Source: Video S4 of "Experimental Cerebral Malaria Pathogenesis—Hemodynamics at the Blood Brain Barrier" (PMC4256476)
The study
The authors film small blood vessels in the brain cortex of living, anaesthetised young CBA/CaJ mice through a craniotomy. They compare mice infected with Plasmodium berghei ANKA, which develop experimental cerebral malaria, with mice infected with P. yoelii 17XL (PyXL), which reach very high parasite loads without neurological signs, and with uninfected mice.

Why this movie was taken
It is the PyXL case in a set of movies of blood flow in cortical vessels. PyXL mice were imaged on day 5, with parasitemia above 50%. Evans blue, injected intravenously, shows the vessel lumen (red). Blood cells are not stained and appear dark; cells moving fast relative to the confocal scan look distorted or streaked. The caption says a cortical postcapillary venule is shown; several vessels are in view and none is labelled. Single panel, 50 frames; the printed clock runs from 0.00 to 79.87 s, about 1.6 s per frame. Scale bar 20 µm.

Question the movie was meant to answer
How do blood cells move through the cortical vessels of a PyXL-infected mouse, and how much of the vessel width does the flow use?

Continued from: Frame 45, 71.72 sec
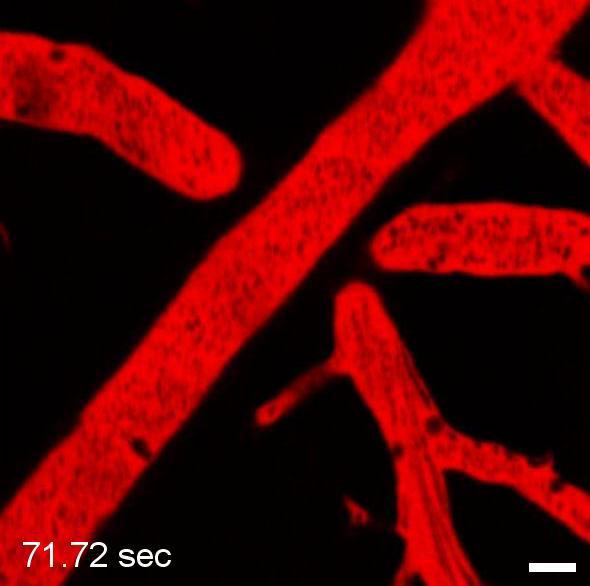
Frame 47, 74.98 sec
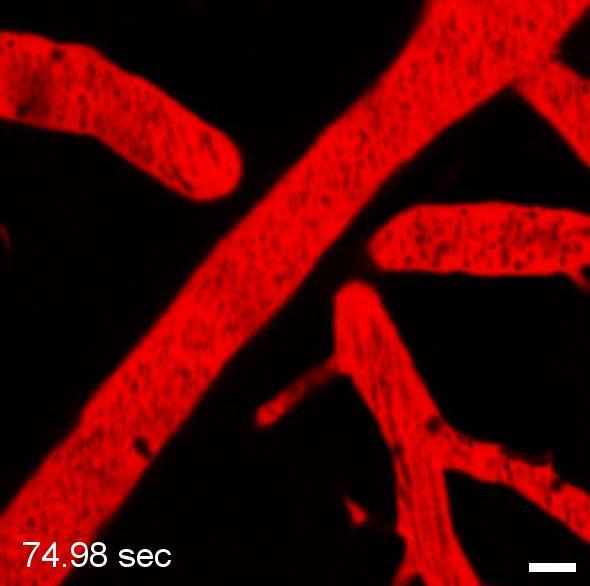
Flow stays steady, and red cells again cross the branching vessel from one wall to the other. Above the fork, the streaks that hugged the leukocyte's wall are gone by the next scan. Some then appear at the capillary's mouth, and by 74.98 s the strongest run through mid-lumen and along the opposite wall to the smaller body. That body keeps its place, so the passing cells have not visibly dislodged it.

In the upper neighbouring vessel, elongated streaks now reach the rounded end, which held only scattered specks at 71.72 s, again showing moving blood there. The side capillary's tip fills evenly at 73.35 s and holds at most a small dark speck at 74.98 s, too small to count as a passing cell.

The leukocyte at the fork and the side branch's round body hold. The main vessel's two-lobed body has advanced to about 5.5 µm from its start, and the upper-wall body of the upper neighbouring vessel is a similar distance from its own, in both cases along the wall, so slow crawling continues. Lumens stay wide, with no visible dye leak.

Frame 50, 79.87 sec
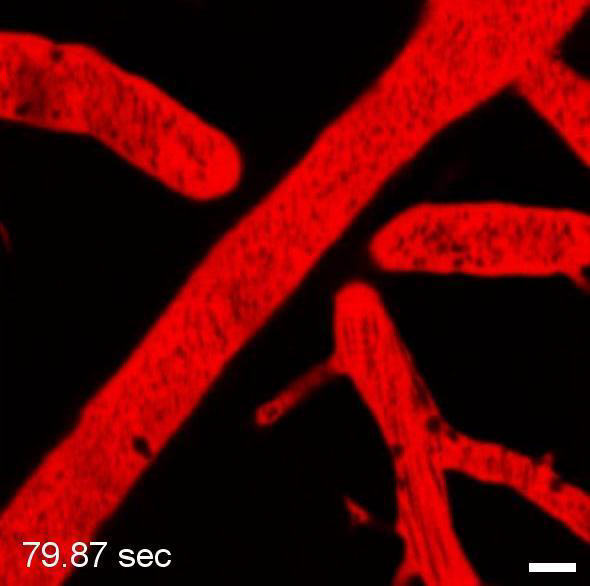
The circulation ends the movie in the steady flow it began with, and cells still pass close to the attached ones. In the branching vessel, red-cell streaks lie toward the leukocyte's wall, then toward the capillary's side. By 79.87 s they reach the leukocyte's edge on the branching-vessel side, with a dark smudge there and a small dark mark just beyond it in the side branch. Both are new in this scan, so they are probably passing cells, though brief pausing cannot be excluded. The capillary tip again shows a clear dark centre rimmed by plasma, consistent with intermittent red-cell passage.

The leukocyte and the smaller body opposite have held for nearly 80 s. The main vessel's two-lobed body and the upper-wall body of the upper neighbouring vessel remain at the wall but have each moved about 6 µm along it since the start, so they are probably crawling leukocytes. Over the whole movie, moving cells use nearly the full width of the larger vessels, with only sparse attached cells, no lasting narrowing and no visible dye leak. In this field, parasitemia above 50% therefore did not by itself obstruct flow in the larger vessels, although speeds and red-cell infection remain unmeasured.

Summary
Evans blue-labelled plasma outlines the vessels, and blood cells exclude the dye. From 0.00 to 79.87 s flow in the larger vessels stays steady. In every scan a new red-cell pattern fills the main vessel almost wall to wall, streaks of moving cells run through the branching vessel, and changing cells reach the rounded vessel ends, so these are probably not plugged. The side capillary's tip alternates between cells and plasma throughout, which suggests intermittent red-cell passage. One short capillary segment beside the branching vessel is held up by a stalled cell from 8.15 to 16.30 s and then clears.

A few presumed leukocytes remain at the wall as blood passes. Those at the fork and in the side branch stay in place for the whole movie, which suggests firm adhesion. Two others remain at the wall but probably crawl: the main vessel's two-lobed body moves about 6 µm along the wall, and so does the body at the upper wall of the upper neighbouring vessel. No lasting narrowing or visible dye leak develops.

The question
The movie answers the question partly. It shows clearly that blood cells keep moving and that the moving column uses nearly the full width of the larger vessels, with the changing cell pattern reaching within about 3–4 µm of the main vessel's wall and closer still in the branching vessel. The main vessel shows this at 0.00, 19.56, 42.38, 66.83 and 79.87 s, and the branching vessel best at 45.64 s. Attached cells occupy only a little of the lumen, and cells pass close beside them, as at 66.83 and 79.87 s. The tissue signal stays flat, which agrees with earlier dye measurements showing no significant leak in PyXL mice (PMC3486917). The study's uninfected movie (S5) likewise shows moving cells near the wall, whereas its P. berghei ANKA movie (S1) has many more round cells at the wall and dye in the tissue. High parasitemia therefore did not by itself obstruct this field. Speed, flow direction, capillary perfusion rate and red-cell infection remain unmeasured, and single movies cannot establish how typical these differences are.

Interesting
1. Two wall cells drift about 4.5 µm per minute in different directions while the fork cells stay put, so tissue motion cannot explain it. They could be monocytes, neutrophils or CD8+ T cells: labelled CD8+ T cells creep about 3 µm in 80 s in the study's PyXL movie S7, while patrolling monocytes in mesenteric venules are reported at about 9 µm per minute (PMC5742122). I am confident of the movement, not of cell type. Longer imaging with leukocyte labels and integrin blockade would test this.

2. A cell-sized gap about 4 µm wide divides the plasma of the short capillary segment in six consecutive scans, then is gone by 17.93 s; a similar gap appears in a single scan at 70.09 s. A leukocyte or a stiff, perhaps infected, red cell may have paused there, as can also happen in healthy capillaries. I am fairly confident of the stall, not of the cell. Labelled leukocytes and parasites, with faster scans, would tell.

3. Long streaks persist in the branching vessel, against short specks in the main one. If the scan advances down the image, streaks mark cells travelling with it at similar speed, roughly 0.15 mm/s or somewhat more, rather than especially rapid flow. The vessels may differ in flow direction or speed. Confidence is low; line scans along each vessel would measure both.

4. The side capillary's tip shows clear dark marks at changing places, for example at 35.86, 53.79, 57.05, 65.20 and 79.87 s, and fills with plasma between them. Single red cells probably pass intermittently, although focus could contribute. Confidence is low to moderate; fast line scans with labelled red cells and parasites would distinguish these.

